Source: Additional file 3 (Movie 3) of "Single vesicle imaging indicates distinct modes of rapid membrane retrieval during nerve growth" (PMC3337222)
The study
The authors culture spinal neurons from stage 22 Xenopus laevis embryos and image the growth cones, the motile tips of extending axons, at high speed. Most experiments use brief local pulses of a fluorescent membrane dye or dextran with confocal microscopy, to ask where and when surface membrane is taken up. Label-free films of growth cones accompany them.

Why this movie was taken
It is a label-free companion to the dye experiments, showing the shape of one living growth cone. It is a single-panel, greyscale time-lapse by differential interference contrast (DIC), 100x oil objective; there is no fluorescent marker, and grey levels show optical relief, not the amount of any molecule. No drug treatment is stated. The black arrow stays fixed in the image and points to the lateral margin of a lamellipodium (a thin sheet of the growth cone). Frames are 2 s apart (0.5 Hz); the printed clock (minutes:seconds) runs from 00:00 to 00:54. Scale bar 5 µm.

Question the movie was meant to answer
How do the shape and surface of the growth cone behave over about one minute, particularly at the lateral margin of the lamellipodium marked by the arrow?

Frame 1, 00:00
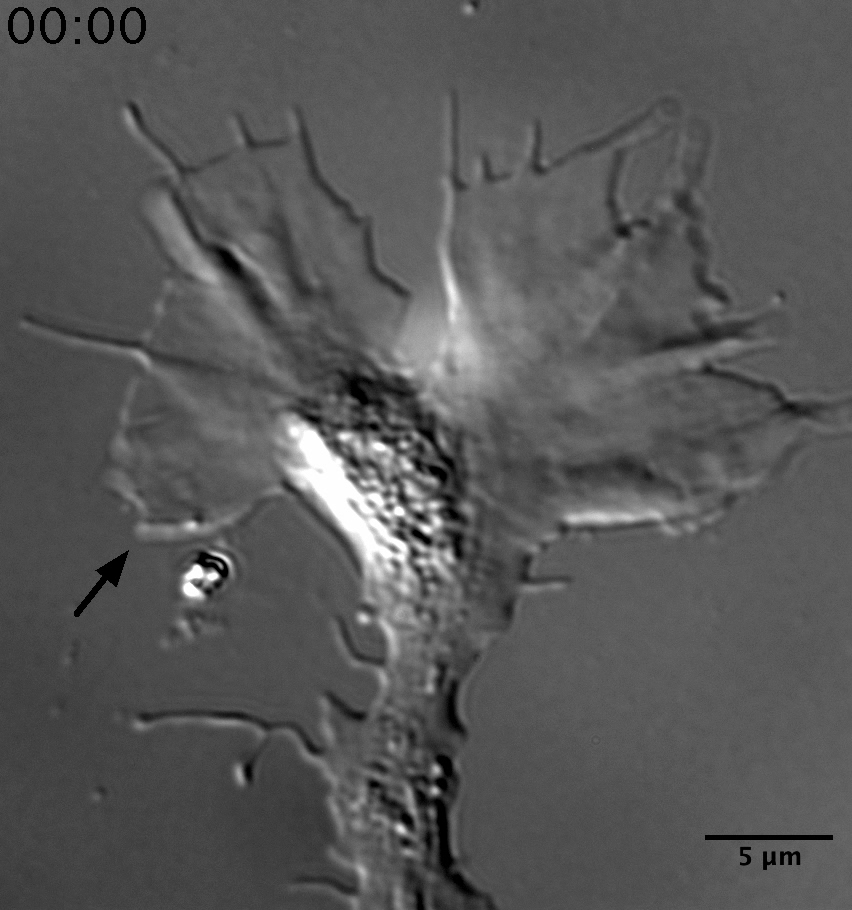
This growth cone is the motile tip of a *Xenopus* spinal axon, caught fully spread, with its thin lamellipodia fanning out on both sides of a thick, granular central domain. That coarse relief is probably packed vesicles, mitochondria and other organelles delivered along axonal microtubules. The smooth peripheral sheets exclude most of them, as expected where a dense actin network fills the space between two closely apposed membranes. Straight ribs cross the sheets and some continue beyond the edge as filopodia, consistent with bundled actin; side filopodia also sprout from the axon shaft.

In other growth cones, actin assembles at the leading edge and is drawn rearward by myosin II and the push of polymerisation, so the edge advances, stalls or folds according to how well adhesion resists that flow. Membrane must be added and retrieved as the area changes, and the movie asks how the surface behaves while this happens, especially at the lateral margin.

At the arrow, the lamellipodium ends in a raised rim about 3–4 µm long, which then curves concavely toward the axon neck. The rim stands out from the flat sheet, so the margin may be thickened, lifted or folded into a ruffle. One frame cannot say whether it is protruding or retracting.

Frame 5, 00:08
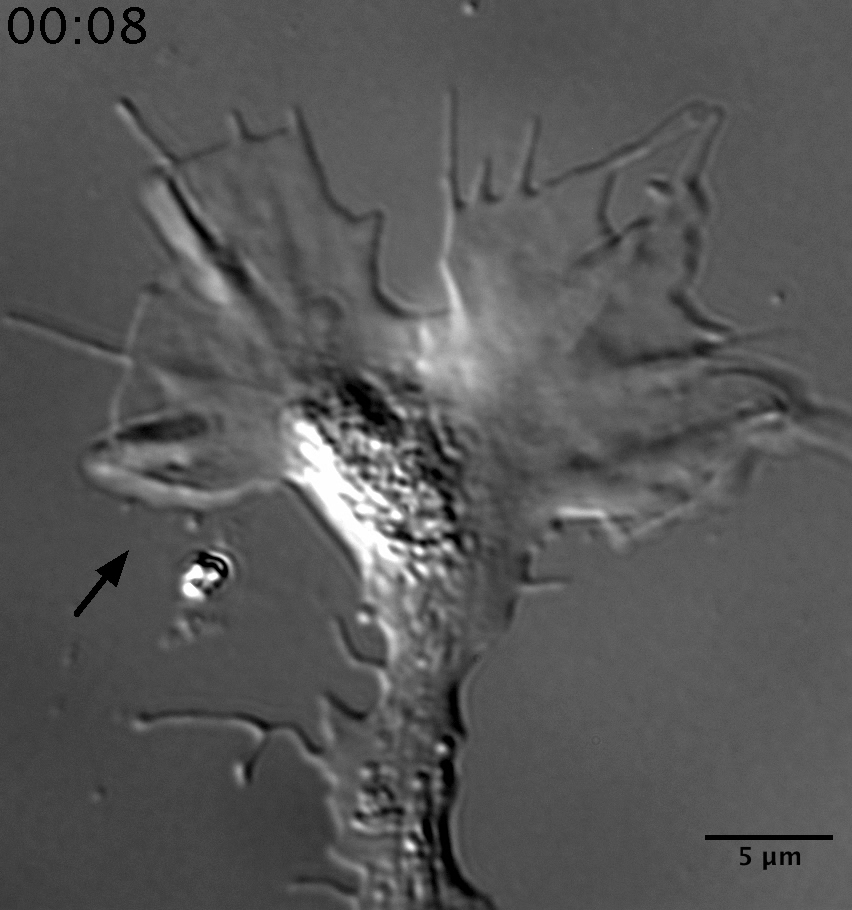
The growth cone is folding its lateral lamellipodium at the arrow, so the earlier rim now reads as the start of a ruffle. Two creases open in the sheet by 00:04 and deepen, while the rim thickens into a ridge running to the axon neck. The lower margin withdraws about 1.5 µm, leaving specks near its old position that may be retraction remnants, yet the lateral corner pushes out about 1 µm. The sheet is therefore buckling and reshaping rather than simply shrinking. Probably adhesion gave way there and actin tension lifted the loose margin; folding lets the outline shrink without any immediate loss of membrane, so it is not evidence of uptake.

At the distal edge, the sheet between two filopodia retreats about 0.8 µm while their tips hold, as stiffer actin bundles would allow. Axon-shaft filopodia barely move, so the remodelling is local. A faint ring about 1.3 µm across appears distal to the central domain, possibly a large vesicle or merely surface relief.

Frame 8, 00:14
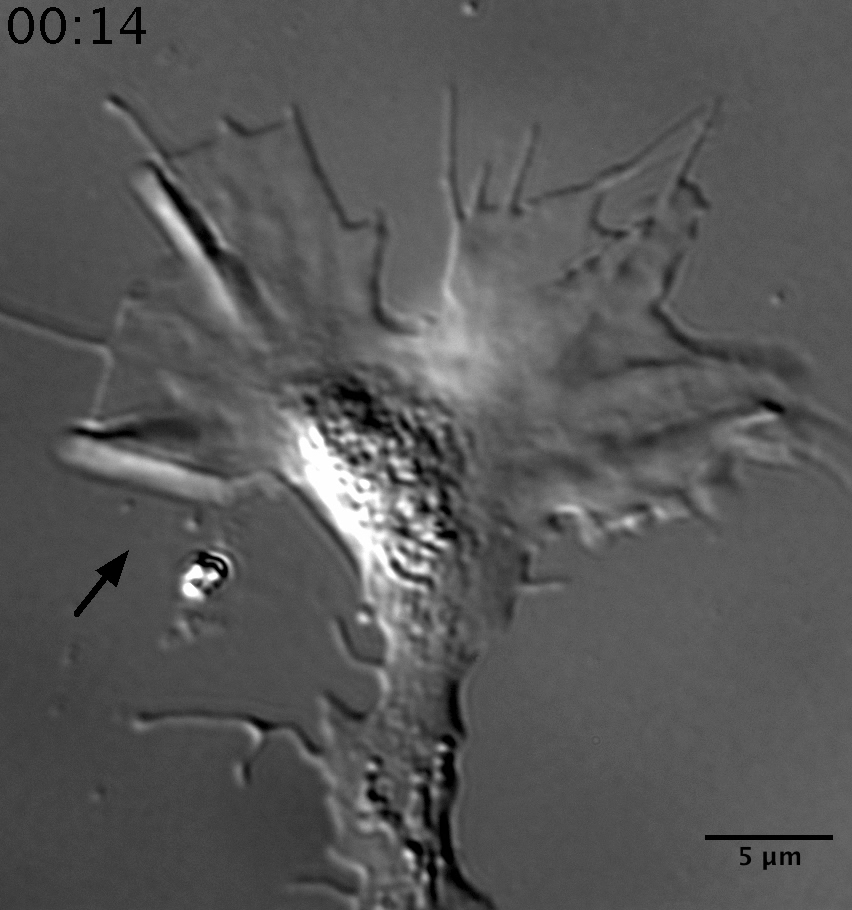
The growth cone is consolidating its lateral fold: the two creases at the arrow become one straight, tube-like ridge about 6–7 µm long. The inner crease fades as the ridge straightens, while the outer one narrows to a sharp groove. Probably the loose margin is rolling or doubling over along a line of actin. That could trap fluid beneath it, as ruffles do in macropinocytosis, but DIC relief cannot show whether the fold has sealed. The lower margin slows but does not stop, withdrawing about 0.5 µm along the outer half of the fold, while the corner pushes out another 1 µm and the neighbouring edge, with its filopodium, advances nearly as far, so folding and protrusion coexist here. The distal rib on this side also sharpens and lengthens, suggesting a second fold.

The opposite lamellipodium withdraws in one part and protrudes in another. Its distal tip narrows to thin strands, the concave edge below retreats about 1 µm and the rear margin becomes scalloped. Between that edge and the lateral tip, however, a thin new veil absorbs two short spikes by 00:10 and advances about 1 µm, probably by fresh actin assembly; its soft edge suggests that it is partly lifted.

The faint ring vanished within 2 s, leaving its identity unresolved.

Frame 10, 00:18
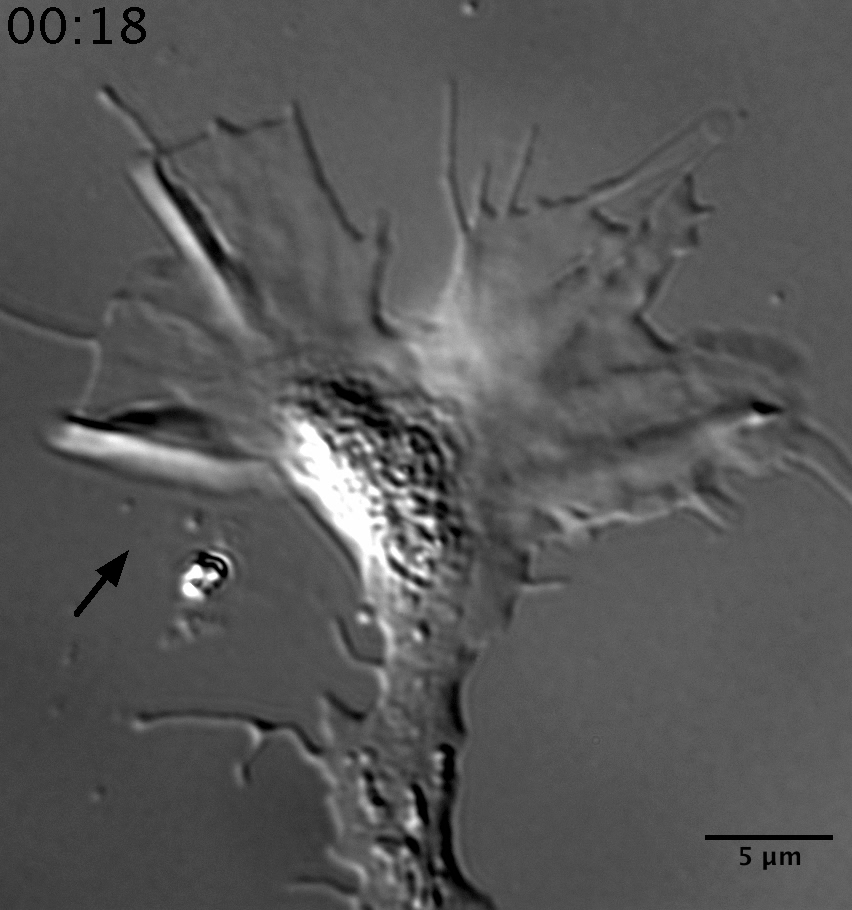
The growth cone is extending its lateral fold inward. The ridge at the arrow now runs unbroken for about 9 µm to the flank of the central domain, taking in the thin strip of margin that still linked them at 00:14. The strip begins to thicken by 00:16. The whole margin withdraws about another 0.5 µm, faster than in the previous seconds, and the groove inside the ridge deepens and widens into a lens-shaped hollow, suggesting that the fold is rising. This inner relief had seemed to be fading, so the fold is not yet a settled tube. Stronger relief does not show closure or uptake.

The lateral corner and the veil beside it still creep out about 0.5 µm, so actin assembly probably continues next to the fold.

On the opposite side, the steep strand at the distal tip swings outward as a filopodium and comes to lie beside a second, narrow process with a faint, rounded end. It looks lost only because a thin process nearly parallel to the DIC shear gives little contrast; its tip stays visible as a dark dot. The nearby concave edge retreats nearly 1 µm, while the new veil beside the lateral tip advances about 0.5 µm. The crease toward that tip sharpens, possibly another fold forming.

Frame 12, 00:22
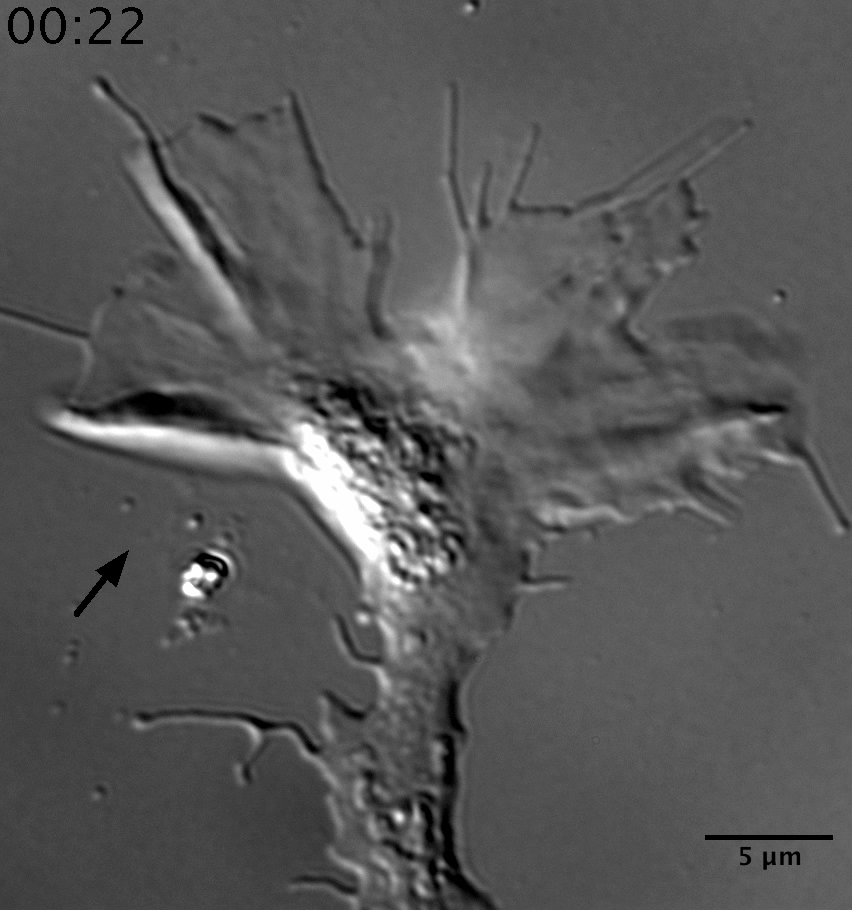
The growth cone is drawing its lateral fold inward as a whole, at its fastest so far. The ridge at the arrow shifts about 0.7 µm distally at a steady pace, roughly 0.2 µm/s, and its inner end now merges with the flank of the central domain. The hollow behind it widens first at 00:20, arching into the sheet, then stretches along nearly the whole ridge. This fits a free margin lifting and folding back over the lamellipodium, probably pulled by contractile actin once adhesion is lost; lamellipodia of other growth cones do lift off the substrate during their cycles of protrusion and retraction (PMC4713067). The hollow could hold trapped fluid, but nothing shows it closing. Some sharper contrast at 00:22 may be refocusing, though the ridge's displacement is too large for that alone.

The lateral veil and distal edge on this side each advance about 0.4 µm, so protrusion continues beside the fold.

On the opposite side, the new veil advances nearly 1 µm more, so this lamellipodium is rebuilding itself beside its retreating distal part. At the lateral tip, two thin processes about 1 µm apart come together and by 00:22 form one straight filopodium pointing outward and rearward. The distal round-ended process and its neighbouring filopodium lie side by side.

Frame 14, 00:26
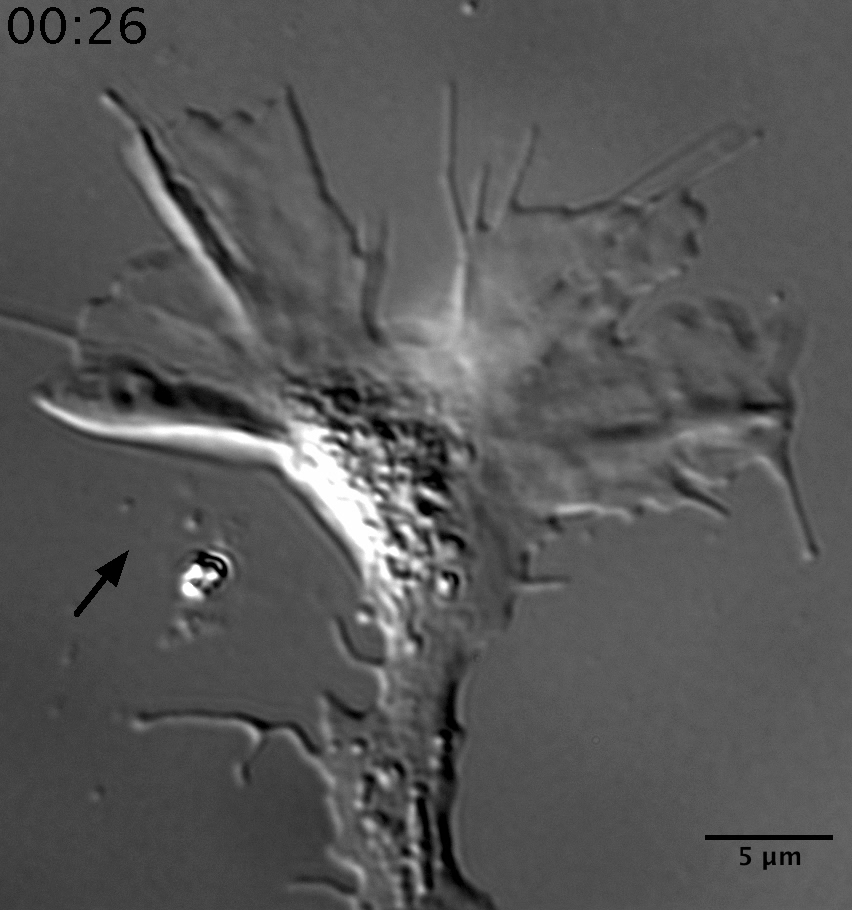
The growth cone appears to be breaking up its lateral fold into separate pockets while still drawing the ridge about 0.5 µm inward. By 00:24 the single hollow behind the ridge at the arrow gives way, in its outer half, to two or three rounded profiles about 1 µm across. Two stay nearly in place to 00:26, while the outermost fades. The ridge narrows in its outer part, and its lateral end moves about 1 µm distally and slightly outward. Probably the folded sheet is settling back onto the lamellipodium and pinching fluid into pockets. In a companion dye film of this study, a fold at a matching lateral margin also breaks up within seconds, leaving fine dye-bearing spots, which makes retrieval plausible here. Wrinkles still open to the medium would look similar in DIC, and a focus shift may exaggerate the change.

The lateral veil creeps out another 0.5 µm, whereas the rib's filopodium distal to it shortens by about 0.6 µm.

On the opposite side, the new veil gains about 1 µm more and its front crumples into soft arcs, as if ruffling, while a separate upright edge grows distally from the lateral tip. Protrusion is therefore refilling the notch. The lateral filopodium's tip swings inward and rearward by about 1 µm each way, suggesting loosened adhesion.

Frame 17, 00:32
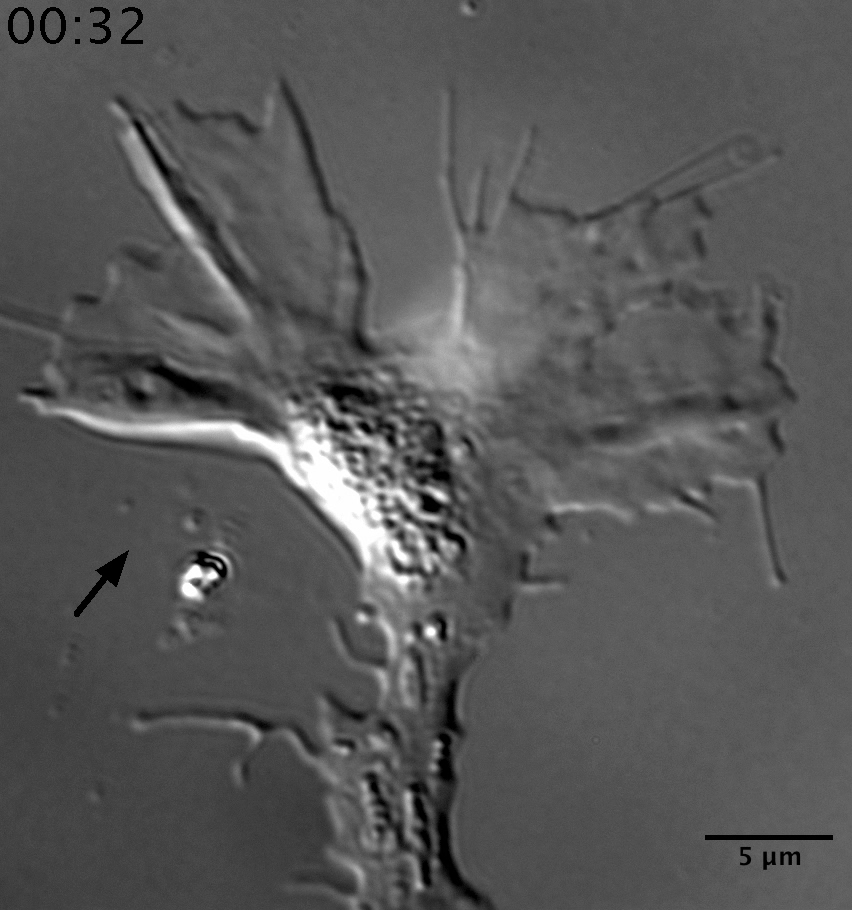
The growth cone keeps one prominent rounded profile in its lateral fold. The inner neighbour merges into a narrowing oblique groove, so my earlier reading of several large pockets was too strong, but a much smaller profile, about 0.5 µm across, becomes visible some 1.4 µm lateral to the survivor from 00:30. The main profile, about 1 µm across, drifts 0.5–0.7 µm toward the central domain, as an internalised vacuole might. A wrinkle carried by actin flow could do the same, and closure remains unproved. The ridge's retreat slows almost to a stop in its outer part; it thins and kinks near its inner end, probably as the fold flattens, while its lateral tip extends about 0.6 µm. The adjoining veil advances up to 1 µm along its filopodium, so protrusion continues.

On the opposite side, the new veil nearly fills the notch and its upright outer edge sharpens, drawing in only slightly, so adhesion is not failing everywhere. The lateral filopodium still swings inward another 1.4 µm and the crease softens.

Behind the central domain, a round, probably vesicular organelle moves nearly 2 µm toward the axon, fastest before 00:28. This suggests microtubule-based retrograde transport, but nothing links it to the fold.

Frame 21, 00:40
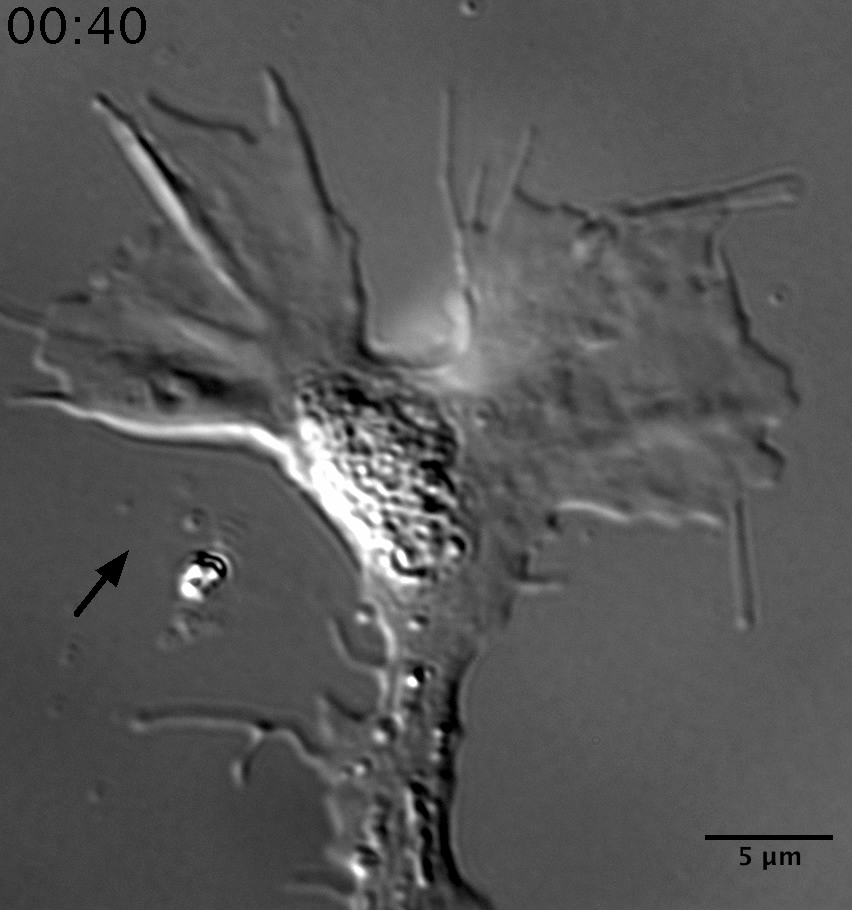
The growth cone is flattening its lateral fold while sweeping the remains inward. At the arrow, the ridge's main length has stopped retreating and thins, and its corner creeps out at least 0.5 µm. The rounded profile, still present, moves about 1 µm toward the central domain, and the smaller profile lateral to it and the neighbouring groove shift with it. Joint motion suggests all are riding rearward actin flow, which favours wrinkles or attached pockets over freely trafficked vacuoles, though it does not exclude uptake.

Protrusion now dominates on this side: the lateral veil advances about 0.6 µm and the distal rib's tip moves outward about 0.7 µm.

The opposite lamellipodium completes its recovery of the notch. By 00:40 the new veil's straight outer edge reaches the older distal sheet, joining the two parts, probably through continued actin assembly. The distal filopodium, sharply visible from 00:34, closes against the round-ended process beside it, so that by 00:40 the two share one base and a blunt tip about 1 µm farther out; filopodial contact of this kind is one setting in which the companion films look for uptake. The rear filopodium's tip moves about 1.8 µm rearward and 1.2 µm inward, with a gain of only about 0.7 µm in free length, so it is mainly carried rather than extending.

The round organelle travels another 2 µm or so down the axon.

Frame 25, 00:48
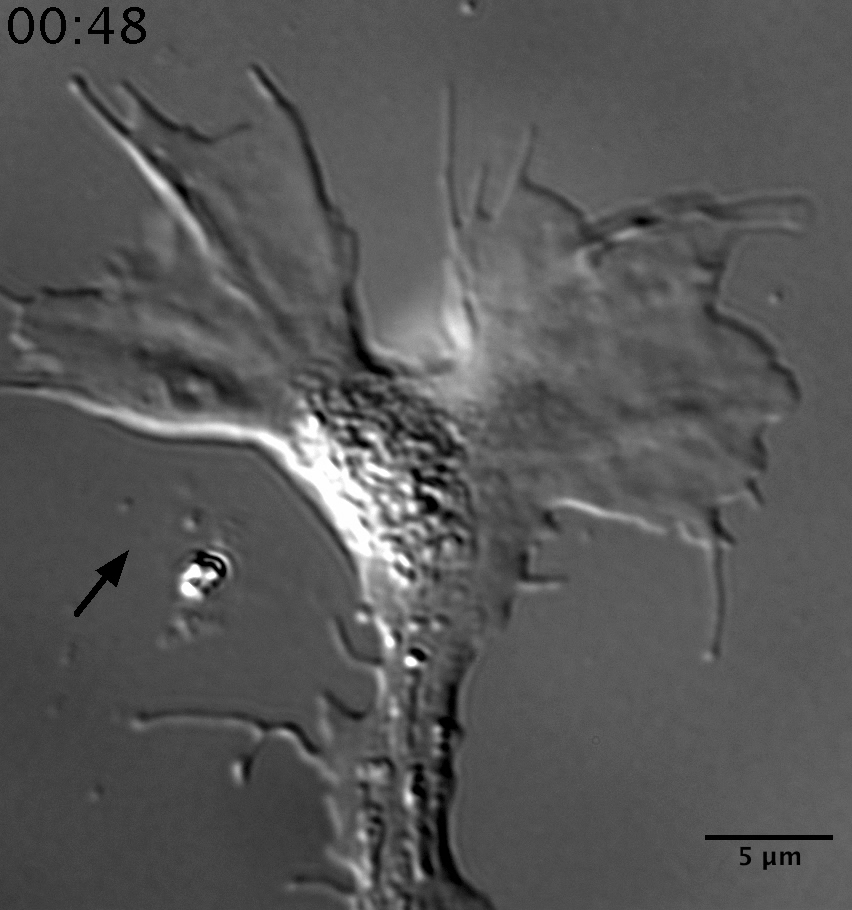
The growth cone is now spreading its lateral sheet where it had folded. At the arrow, the ridge thins into a smooth arc as its corner passes out of view, and the veil advances about 1 µm. The distal rib's tip extends a similar distance while its thick relief slims, so folded membrane may be paid back into the flat sheet, with actin assembly probably pushing the edge. The veil between the distal filopodia, in contrast, draws back about 0.6 µm. The rounded profile moves another 1 µm or so inward and loses about a third of its contrast, fitting a flattening wrinkle or shrinking pocket; it never visibly reaches the central domain, so uptake stays unproved.

On the opposite side, a new crease forms along the base of the joined distal processes after 00:44 and deepens by 00:48, so the site of contact is itself beginning to fold. Nearby veil edge pulls in about 1 µm while the stretch below bulges outward, suggesting tension redistributed within the sheet. The rear filopodium's tip moves about 1.3 µm inward and 1.3 µm rearward, but the sheet spreads along its base, so its free part does not lengthen.

The round organelle halts at about 00:42 and then moves nearly 1 µm back toward the growth cone, a reversal that bidirectional microtubule transport allows.

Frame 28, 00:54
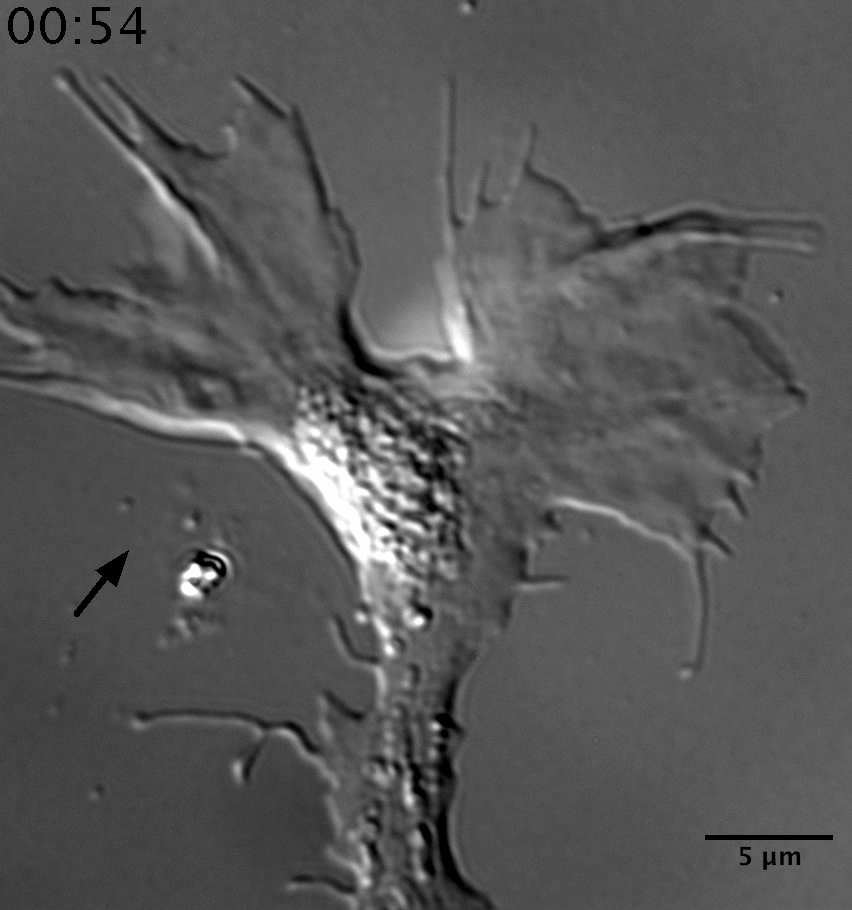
The growth cone keeps spreading its lateral sheet, while the fold at the arrow relaxes but does not vanish. The ridge dims and, by 00:52–00:54, its outer part splits lengthwise into two faint lines while a kink forms near its inner end. The margin bulges outward about 0.4 µm at the kink only; elsewhere it stays put or drifts slightly inward. The doubled line could be folded membrane opening out, though a second fold could look similar. The rounded profile persists and shifts another 0.6 µm or so inward, yet ends about 3 µm short of the central domain. The movie therefore shows folding, inward drift and re-spreading within a minute, but not uptake.

Distally, veil fills in by about 1 µm along one filopodium, which bends at its junction with the sheet, while the middle of the same edge retreats about 0.6 µm, so gain and loss lie within 2–3 µm of each other.

On the opposite side, the crease at the joined distal processes grows into a strong ridge about 5 µm long. This is a second fold, formed where the two processes came together, as the one at the arrow wanes. A thin veil remains below it, the rear margin smooths and the outer edge of the sheet broadens into a soft band, perhaps lifting.

The neck organelle, nearly still until 00:50, moves about 1.6 µm toward the central domain, strengthening the case for anterograde transport.

